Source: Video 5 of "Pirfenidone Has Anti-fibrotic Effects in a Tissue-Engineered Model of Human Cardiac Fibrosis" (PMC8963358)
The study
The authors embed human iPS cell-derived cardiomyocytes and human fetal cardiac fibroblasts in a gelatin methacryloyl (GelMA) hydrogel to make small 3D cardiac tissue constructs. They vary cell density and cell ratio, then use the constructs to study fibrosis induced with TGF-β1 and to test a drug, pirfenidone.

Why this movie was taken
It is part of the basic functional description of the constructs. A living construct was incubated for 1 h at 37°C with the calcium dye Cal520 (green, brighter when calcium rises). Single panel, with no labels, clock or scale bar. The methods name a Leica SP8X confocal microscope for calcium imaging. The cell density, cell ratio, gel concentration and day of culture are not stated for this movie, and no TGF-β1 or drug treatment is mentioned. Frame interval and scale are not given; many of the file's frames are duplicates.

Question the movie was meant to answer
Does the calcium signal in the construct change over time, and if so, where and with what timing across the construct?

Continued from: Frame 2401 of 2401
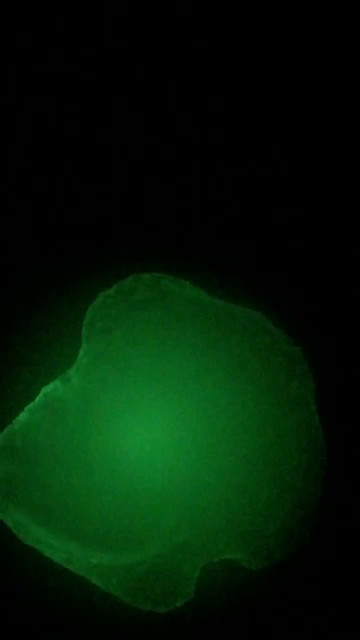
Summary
The construct works as a slow, coupled piece of heart muscle. A beat is already under way at frame 1, then onsets come near frames 341, 687, 1031, 1374, 1720, 2055 and 2400, so the interval is about 345 frames (336–347). In every complete beat, calcium rises first at the outer end of the fold and within about 5 frames along the whole cropped side, including the notch and most of the flap. It reaches the opposite rim at about 12–17 frames, the shoulder at about 25 and the upper lobe last, about 30–40 frames after onset. Cardiomyocytes probably relay this wave through gap junctions, with L-type entry and ryanodine-receptor release causing the fast rise. SERCA and sodium-calcium exchange probably drive the recovery, which fills most of the cycle: calcium peaks at 55–80 frames and is halfway down by about 130–170.

The tissue contracts weakly once per beat. The margin between notch and cropped edge moves inward within about 10 frames of onset, the flap from about 20, and the fold's outer edge only from about 50–60. The flap is farthest in at about 100 and the fold edge at about 120–140; then all recoil. Net shortening is about 1% from lobe to flap and about 2% between notch and fold, probably because gel and matrix resist it.

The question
The movie answers this partly. Calcium clearly changes over time, in repeated, nearly regular transients across all the visible tissue, by about 40–90% over rest in the outer regions and 12% in the bright centre. The kymograph shows this, as does the contrast between resting frame 681 and active frame 1836. Spatial order is well supported: the outer fold leads at frames 341, 686, 1031 and 2401, frames 1381 and 1726 show the whole cropped side active, and the lobe is the last region to rise in all seven transients that are seen through. Activation takes about a tenth of each cycle. No visible patch fires between beats. The resting signal of the centre falls about 6% over the recording, which fits slight bleaching and is too small to imitate the beats. The movie does not give beat rate, conduction speed or the true starting site, because time, scale and the tissue beyond the cropped edge are missing. Thick, overlapping tissue blurs timing in the centre. Pacing and spontaneous firing look alike here.

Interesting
First, the lobe fires about 30 frames after the notch that it borders, after the shoulder and from the shoulder side. Poor coupling at the notch could force this longer route. In fibrotic heart, collagen septa slow propagation and make conduction paths zig-zag (PMC4637154), but fibroblasts need not be the culprit: in mouse engineered tissue, fetal cardiac fibroblasts gave more connexin 43 and faster conduction than adult ones (PMC5299411). I am sure of the order in the visible tissue but not of the cause. Faster optical mapping, then staining the same construct for connexin 43, troponin and vimentin, would test it.

Second, movement follows calcium by a different lag in each place. The early margin moves inward almost at once and is then drawn back out, past its resting position, as the late regions pull, while the early-firing fold edge moves inward only around or after the time the lobe fires. In iPS cell-derived cardiomyocytes, contraction starts only after the calcium rise has begun (PMC5754453), so some lag is expected; the rest could reflect a viscoelastic gel or late regions tugging on early ones. Blebbistatin, softer gels and local strain mapping would separate these.

Third, every recovery follows the same fast-then-slow course, and the outer fold and rim reach half recovery before the lobe and shoulder. This suggests stable calcium handling and dominance by one source, though dye binding could shape the tail. I am fairly sure of the repeatability. A lower-affinity dye, SERCA or exchanger inhibitors, and a full-field recording with and without pacing would test the mechanism.

